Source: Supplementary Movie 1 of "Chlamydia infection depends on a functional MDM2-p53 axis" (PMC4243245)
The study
The authors infect cultured human cells with the bacterium Chlamydia trachomatis L2 and study the host tumour suppressor p53 and its regulator MDM2 using protein blots, live imaging and inhibitors.

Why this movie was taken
It is the basic live recording, without added drug, of p53 in single intact cells, avoiding cell lysis and population averaging. MCF7 reporter cells carry p53-Venus (shown in green; p53 level, measured in the nucleus), made from a constitutive metallothionein promoter, and mCherry-53BP1 (presumably the red; a nuclear protein that can gather at DNA breaks). Fluorescence is overlaid on brightfield in a single panel; green and red together look yellow to orange. About one bacterium per two cells was added (MOI 0.5), so infected and uninfected cells share the field; infected cells are recognised by a bacteria-filled inclusion in brightfield. Filming starts 24 h after infection; one frame every 20 min, clock in h:min from 00:00 to 20:40. No scale bar.

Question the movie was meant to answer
How does the p53-Venus signal behave over time in infected and uninfected cells?

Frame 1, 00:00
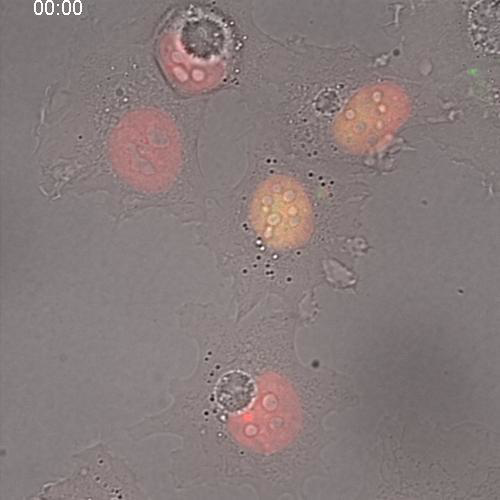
P53 is a transcription factor that cells make continuously and destroy quickly: MDM2 ubiquitinates it for the proteasome, and p53 itself induces MDM2. In other work on MCF7 cells, this delayed feedback produces p53 pulses several hours long, strongly after DNA breaks and sporadically in undisturbed cells. Because a constitutive promoter drives p53-Venus here, changes in nuclear Venus should mainly report protein stability. Chlamydia grows inside a membrane-bound inclusion and depends on a living host, so the experiment asks whether infection alters this rhythm.

At 24 h the field is mixed. The uppermost and lowermost cells carry large, granular inclusions that indent their nuclei; both nuclei show mCherry-53BP1 but little p53-Venus. The upper-right cell has a much smaller vacuole beside its nucleus, probably a younger or slower-growing inclusion, and still contains p53. The central cell, with no visible inclusion, has the strongest p53 signal, yet the left cell, also without one, has little. Low p53 therefore cannot yet be assigned to infection; the left cell may simply be between pulses. The lowermost nucleus has one bright 53BP1 focus near the inclusion, possibly a damage site, without evident p53 accumulation. Only time can separate a trough from lasting loss.

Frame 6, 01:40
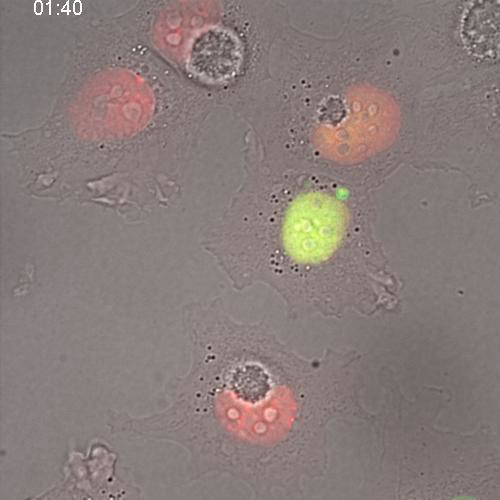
The central uninfected cell is letting p53 escape degradation. Its nuclear Venus climbs at every step to 01:40, while 53BP1 forms no obvious focus. With synthesis roughly constant, this fits MDM2-driven turnover easing, as on the rising arm of a p53 pulse; only a later fall would establish one. The first 20 minutes deserve caution, because Venus and 53BP1 brighten in several nuclei together, so part of that step may come from imaging. A compact Venus-bright body beside the nucleus also intensifies, perhaps aggregated reporter.

The upper-right infected cell then moves the other way: its p53, highest at 00:20 to 00:40, slips slowly until 01:20 and falls sharply to about half by 01:40, as the small inclusion comes to indent the nucleus. That could be infection-enhanced degradation or simply the falling arm of its own pulse.

Both cells with large inclusions stay low in p53. In the lowermost, the large 53BP1 focus disperses, leaving only small specks, so any damage it marked produced no clear p53 response. The left cell also remains low, so low p53 still does not identify infection.

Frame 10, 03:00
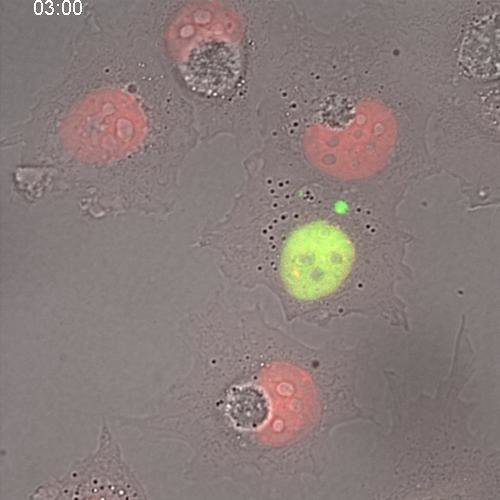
The upper-right infected cell has now cleared almost all its p53: nuclear Venus falls fastest between about 01:20 and 02:00, halving roughly every half hour, and by 02:40 only a trace remains beside mCherry-53BP1. Because 53BP1 stays in the nucleus, general leakage of nuclear protein is unlikely. With constitutive synthesis, so quick a loss implies active destruction, probably by MDM2 and the proteasome. Its inclusion is still pressed into the nucleus, but the falling arm of an ordinary pulse would look the same; what matters is whether p53 returns.

The central uninfected cell stops accumulating p53 and holds a plateau from about 01:40 to 03:00, so destruction now balances synthesis. Its nucleus forms a 53BP1 focus beside a nucleolus from 02:00, which fades as another appears on the opposite side by 03:00. These may mark DNA breaks, but they became visible after p53 had begun rising, so they cannot simply be called its trigger.

The cells with large inclusions remain low in p53, as does the uninfected left cell.

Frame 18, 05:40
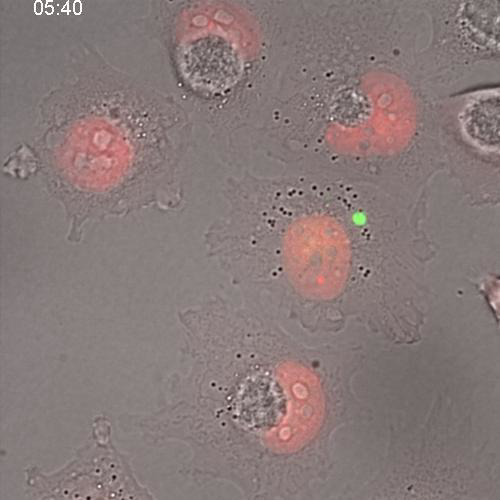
The central uninfected cell has now completed the rise and fall of a p53 pulse. Nuclear Venus stays high until about 03:40, drops steeply to 04:40, then tapers to a faint remnant at 05:40. Such a delayed fall is what negative feedback predicts: accumulated p53 probably induced enough MDM2 to restore its own destruction. At its steepest p53 again halves about every half hour, much like the earlier loss in the upper-right infected cell, so that loss needs no faster degradation than an uninfected cell can mount. The Venus body beside the nucleus stays bright, which argues against bleaching and suggests reporter there is shielded from turnover. A 53BP1 focus remains in the nucleus as p53 falls, so clearance did not require every focus to resolve.

The upper-right infected cell shows no p53 return. Transient 53BP1 foci appear at its nuclear edge between 03:20 and 05:00 without a visible p53 response, while its enlarging inclusion bends the nucleus into a crescent. The lowermost inclusion also expands, with p53 still low. Failure to pulse again, rather than the fall itself, would be the telling sign of infection.

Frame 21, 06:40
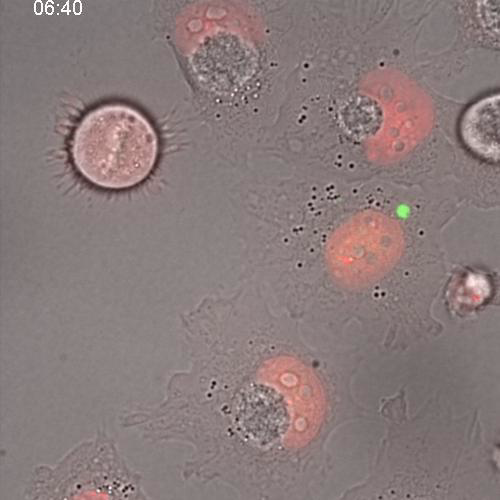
The uninfected left cell has entered mitosis. By 06:00 its chromatin looks coarser and its nucleoli are disappearing. By 06:20 the cell has rounded up and mCherry-53BP1 fills it, so the nuclear envelope has opened. At 06:40 a central bar, probably chromosomes aligned at metaphase, crosses a sphere still held by retraction fibres. The spread of 53BP1 therefore reflects mitosis rather than loss of the protein, and in other cells 53BP1 is largely kept off mitotic chromosomes. This cell showed little p53 throughout its approach to division. Low p53 would leave p21, which can block mitotic entry, largely uninduced, so here it probably marks an unstressed cycling cell as much as a trough between pulses.

The central uninfected cell retains a faint p53 remnant and a 53BP1 focus that becomes larger and irregular, possibly unfinished repair, without a second pulse so far. The upper-right infected cell still shows no p53 recovery. The lowermost infected nucleus may gain a trace of Venus by 06:40, too slight to call a rise.

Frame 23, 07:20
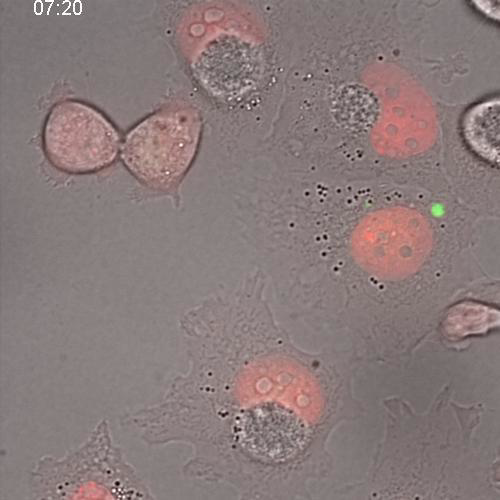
The uninfected left cell has completed chromosome segregation and cytokinetic furrowing. It is still a single sphere at 07:00, the metaphase bar no longer distinct; by 07:20 two daughters are joined only by a narrow bridge, so anaphase and furrow ingression fit within about 20 minutes. They separate at right angles to the earlier chromosome bar and toward the sides with the most retraction fibres. In other cultured cells, such fibres help orient the spindle. Both daughters are already flattening at their edges, while 53BP1 remains spread through them with no distinct nuclei yet, so nuclear import has probably not recovered. Neither shows clear p53 accumulation.

The central cell's remaining p53 dims slightly and its 53BP1 focus becomes less prominent, with no second pulse. The upper-right infected cell stays low in p53. In the lowermost cell the possible Venus trace does not build, and the nucleus and inclusion rotate together, the nucleus remaining wrapped around its inclusion.

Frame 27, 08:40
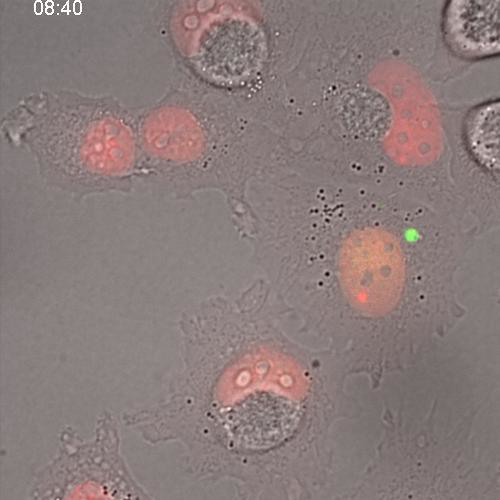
The central uninfected cell has just started a second p53 pulse. Nuclear Venus stays at its faint trough through 08:20 and lifts off at 08:40, about three hours after the first pulse had faded to its remnant. This rhythm fits the MDM2 loop: as p53 falls, MDM2 synthesis probably wanes until p53 escapes degradation again. A compact 53BP1 focus is prominent from 08:00, before p53 rises. It may be the earlier focus carried round as the nucleus turns, so persistent damage could be prompting the new pulse, although this movie cannot prove that link.

The upper-right infected cell does not follow. Its inclusion expands and bends the nucleus further, and a small 53BP1 focus at the nuclear edge brings no visible p53. Both cells with large inclusions also stay low.

The daughters of the uninfected left cell have concentrated 53BP1 in compact nuclei by 07:40, showing that nuclear envelopes and import are restored. Their nuclei then swell as the cells spread, still with little p53, so low p53 alone remains no mark of infection.

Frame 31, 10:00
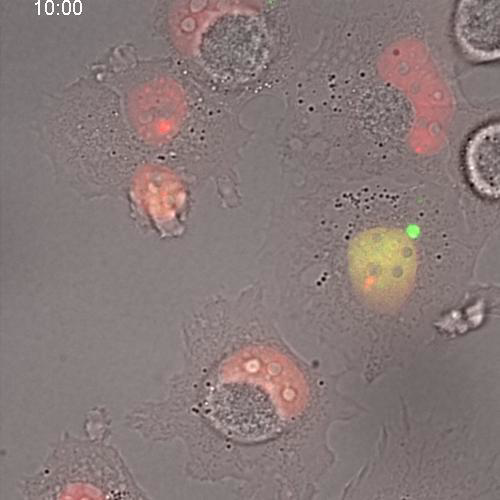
The central uninfected cell is well up the rising arm of its second p53 pulse. Nuclear Venus strengthens at every step and by 10:00 is several times its trough, so p53 is accumulating faster than MDM2 can clear it. Its 53BP1 focus persists, consistent with unresolved damage sustaining the rhythm.

The daughters now diverge, about two hours after division. The upper gathers 53BP1 into a focus that appears by 09:20 and brightens. In other work, G1 cells assemble 53BP1 bodies around DNA damaged before mitosis (PMC5751214), a plausible origin here. Little p53 follows so far. Its sister bulges at one edge at 09:00, re-flattens, then by 10:00 contracts into a compact, rough-surfaced cell. This could be early death or transient contraction; its slightly higher Venus may only reflect thickness.

The upper-right infected cell still misses this pulse as its nucleus bends further, and the uppermost stays low. The lowermost infected nucleus gains a little Venus from about 09:20 while its 53BP1 is steady: perhaps a weak p53 rise, still only a small fraction of the central cell's.

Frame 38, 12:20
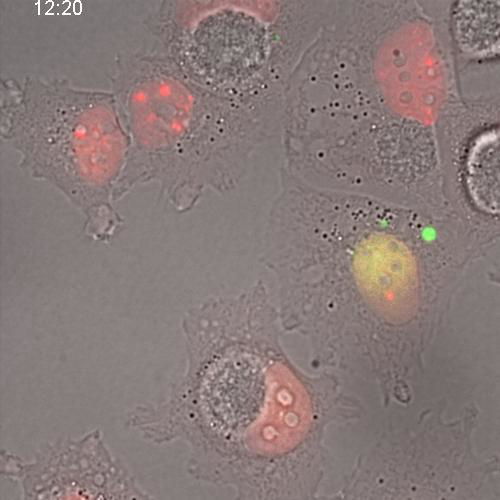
The central uninfected cell is now clearing its second p53 pulse. Nuclear Venus holds its peak from about 10:40 to 11:20, at some two thirds of the first pulse, then falls to about half of that by 12:20. The two peaks lie about eight and a half hours apart, long for the MDM2 loop, whose damage-driven period is near five hours in other work (PMC3218058); basal pulses are less regular. Degradation regains control while a 53BP1 focus persists.

The contracted daughter was not dying: it re-spreads by 10:40 with a smooth nucleus. Most of its extra Venus goes with the contraction, as thickness would explain, and the small remainder fades by 12:20. Both sisters now carry multiple 53BP1 foci, consistent with shared replication damage inherited through mitosis, though imaging stress is possible. Neither raises p53 clearly, so the foci bring no prompt pulse.

The upper-right infected cell also gains foci without recovering p53. As its inclusion shifts to one pole, the crescent nucleus relaxes to an oval by 12:00, so bending cannot by itself explain the low p53. The lowermost infected nucleus peaks weakly in Venus around 10:20 to 11:00, then fades, a barely visible p53 rise rather than a full pulse; the uppermost stays low.

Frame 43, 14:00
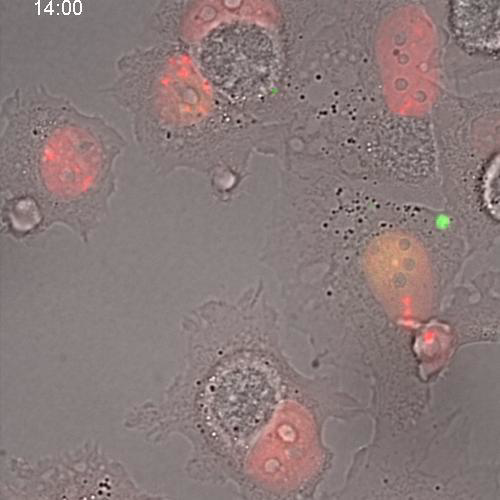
The central uninfected cell keeps degrading its second p53 pulse: nuclear Venus falls gradually from 12:20, and by 14:00 53BP1 dominates the nucleus, though p53 remains above its earlier trough. Its 53BP1 focus stays compact until 13:40. At 14:00 streaks of 53BP1 lie at the nuclear end touched by a small, 53BP1-positive cell that has moved in, alternately rounding and stretching. They could be the stretched focus or material from the newcomer, so they are not clear evidence of new damage.

The upper daughter, dense with 53BP1 foci, shows a faint Venus gain at 14:00. This may be the delayed start of a damage-linked p53 pulse, but its nucleus has also become more compact, and a single frame cannot establish a rise. Its sister keeps foci with little p53 as the two separate.

The infected cells still show no p53 recovery. The lowermost nucleus loses much of its crescent shape as it slides along its inclusion, again separating nuclear bending from low p53.

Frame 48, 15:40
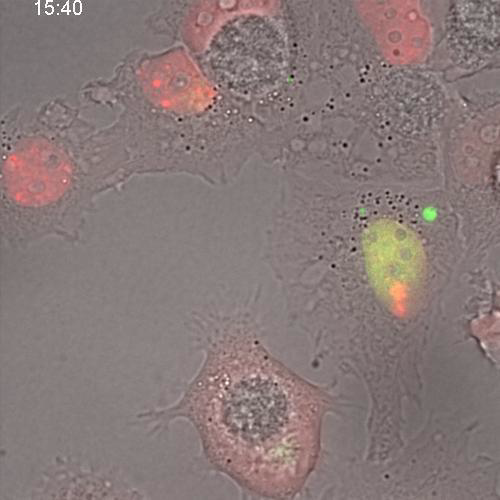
The central uninfected cell has launched a third p53 pulse. Nuclear Venus rises gently from 14:20, then faster to 15:40, rather under six hours after the second rise began, as expected if MDM2 has waned again. Its 53BP1 streaks remain after the small neighbour leaves and gather into a large cluster, so they belong to this nucleus; persistent damage may sustain the rhythm.

The lowermost infected cell appears to enter mitosis. Its chromatin coarsens by 15:20; by 15:40 mCherry-53BP1 floods the contracting cell, so the nuclear envelope has opened, with the inclusion still inside. A tangled Venus-positive patch near where the nucleus lay is probably p53 on condensing chromosomes rather than a pulse, since the nucleus showed almost no Venus 20 minutes earlier. Nuclear rupture in a dying cell remains possible.

The upper daughter's Venus gain builds patchily between 14:40 and 15:20 but recedes by 15:40: at most a weak p53 response. Its sister stays low, as do the two upper infected cells.

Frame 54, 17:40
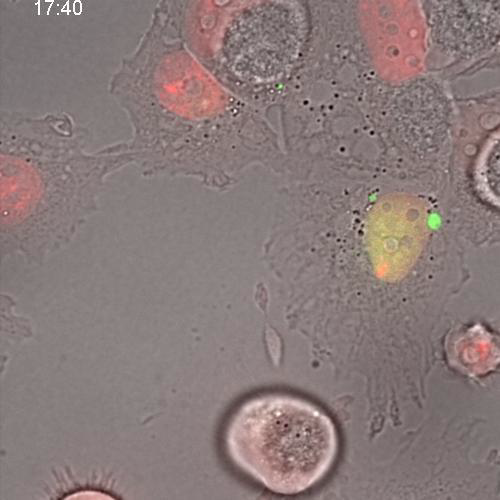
The infected lowermost cell rounds up fully by 16:20, leaving retraction fibres and a beaded strand of cytoplasm. This supports mitotic entry, and the lack of blebbing weakens the case for death. It then stalls: two hours after 53BP1 flooded the cell, there is no furrow, whereas the uninfected left cell divided within about one. The inclusion may be obstructing spindle assembly or chromosome alignment, keeping the mitotic checkpoint active; in other work, Chlamydia infection is linked to extra centrosomes, multipolar spindles and blocked cytokinesis (PMC10193975). The Venus-positive patch stays compact beside the inclusion to 16:40, then dims at 17:00 to 17:40 as the cell turns, through dispersal, p53 loss or movement out of focus.

The central uninfected cell holds the peak of its third p53 pulse from about 16:00 to 17:00, slightly below the second, then loses p53 clearly by 17:40. This peak follows the second by about five and a half hours, so the rhythm recurs but is not strictly periodic. Its 53BP1 cluster shrinks, perhaps through partial repair.

The upper daughter's faint p53 patch largely disappears, and its sister and the two upper infected cells remain low.

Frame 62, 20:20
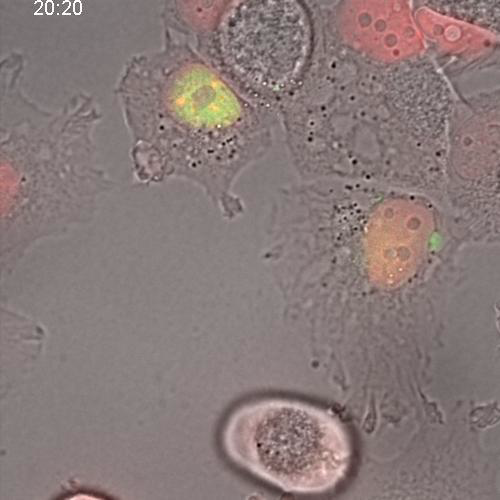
The uninfected upper daughter has finally released p53 from degradation. Nuclear Venus lifts off at 18:20, is clear by 18:40 and peaks at about 20:00, excluded from the nucleolus, with 53BP1 foci still present; at 20:20 it has begun to ease. This response comes about nine hours after its first focus and about five after its weak rise near 15:00. Damage may have primed a delayed pulse, though the trigger remains unknown. Its sister, mostly beyond the edge of view, gains only a faint, brief Venus signal around 19:20. The infected cell pressed against the upper daughter stays low, making a field-wide cause unlikely.

The central uninfected cell clears its third pulse by about 19:00. Its 53BP1 cluster shrinks to a point and is no longer distinct by 19:20, probably through repair. Slightly more Venus at 20:20 could start a fourth pulse.

The lowermost infected cell remains rounded and unfurrowed over four hours after its nuclear 53BP1 dispersed. Its Venus patch returns from 18:00 to 20:00, as strong as before and still beside the inclusion as the cell turns. If it marks condensed chromosomes, they have neither separated cleanly nor decondensed, which fits arrest. The visible part of the upper-right infected nucleus still shows no p53 recovery.

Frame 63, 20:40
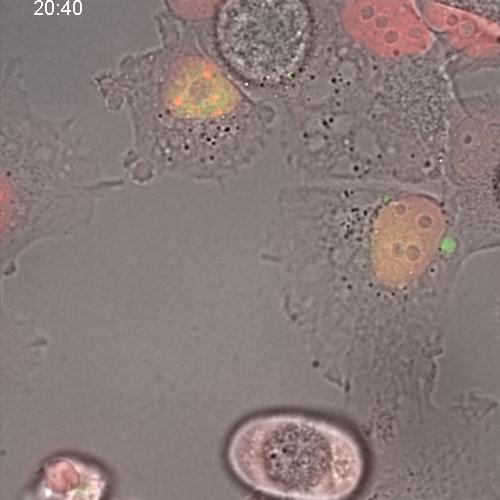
The uninfected upper daughter is on the falling arm of its p53 pulse: nuclear Venus, already easing at 20:20, halves again by 20:40, while 53BP1 foci and overall nuclear 53BP1 persist. MDM2 has probably regained control, as fast as in the central cell's first pulse, with damage marks unresolved. The central uninfected cell keeps the small Venus gain it made at 20:20, about six hours after its third rise began, without a further clear increase. This may be a fourth pulse starting; no 53BP1 focus is distinct, so visible damage may not be needed to restart it.

The lowermost infected cell remains rounded and unfurrowed five hours after 53BP1 flooded it, its inclusion still occupying the middle where a furrow would form. The upper-right infected cell has not restored p53 in over 17 hours, despite recurrent 53BP1 foci, while the central cell has pulsed repeatedly. This supports infection suppressing p53 pulses, probably through sustained degradation, but the hours-long quiet of uninfected cells and the few cells followed make it an association; inhibitors must test the mechanism.

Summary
Cells make p53 continuously and destroy it through MDM2, which p53 itself induces; in other work this delayed feedback generates pulses. The central uninfected cell shows that behaviour. p53 rises from 00:00, stays high from 01:40 to about 03:40 and falls by 05:40; it rises again from 08:40 to a lower peak at 10:40 to 11:20, then peaks a third time, slightly lower still, at 16:00 to 17:00. A fourth rise may begin at 20:20. The upper-right infected cell loses almost all its p53 by 02:40, fastest between 01:20 and 02:00, and never visibly restores it. The uppermost infected cell stays low; the lowermost makes only a faint, transient rise around 10:40. The left uninfected cell is also quiet; it divides at about 07:20, and its upper daughter, after a weak rise near 15:00, makes one strong pulse peaking at 20:00 and falling by 20:40. The lowermost infected cell disperses 53BP1 by 15:40 and rounds up without dividing. With synthesis driven constitutively, sustained degradation probably keeps infected cells low, but MDM2 and proteasome activity were not measured here.

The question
Uninfected cells can pulse p53, whereas the infected cells remain low or lose p53 without recovering it. The movie answers this partly: the behaviour of individual cells is clear, its cause is not. The best contrast is the central cell, high at 01:40, low at 05:40, high at 10:40 and 16:20, beside the upper-right infected cell, which contains p53 at 00:20 but almost none from 02:40 on. The initial loss alone is not infection-specific, because the central cell clears its first pulse equally fast, halving about every half hour; over 17 hours without recovery is more telling. In the study's companion movie with the MDM2 inhibitor nutlin-3a, infected nuclei carry strong p53 for hours, which fits MDM2 acting in infected cells. Few cells were followed, and long-quiet uninfected cells show that low p53 does not identify infection.

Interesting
First, the lowermost infected cell stays rounded and unfurrowed for five hours after 15:40, its inclusion occupying the middle. A Venus-positive patch, probably p53 on condensed chromosomes, lies beside the inclusion and is seen again from 18:00 to 20:00. The inclusion may obstruct the spindle and sustain checkpoint arrest. I am fairly confident of mitotic entry, less of the cause. Imaging tubulin, chromosomes and cyclin B, with checkpoint inhibition, would test it.

Second, both uninfected daughters gain 53BP1 foci after division, yet only the upper raises p53 strongly, about nine hours after its first focus; the sister shows at most a faint, brief rise at the edge of view. Inherited replication damage could prime a delayed response; the foci are clear, the link is uncertain. γH2AX and p21 reporters, sister-pair tracking and lower light exposure would help.

Third, the upper-right nucleus bends around its inclusion by 10:00, then becomes oval by 12:00 as the inclusion shifts, while p53 stays low. Bending is clearly reversible and therefore unlikely to explain low p53 alone. Cytoskeletal forces probably shape it; imaging actin, microtubules and lamin during acute cytoskeletal disruption would test this.

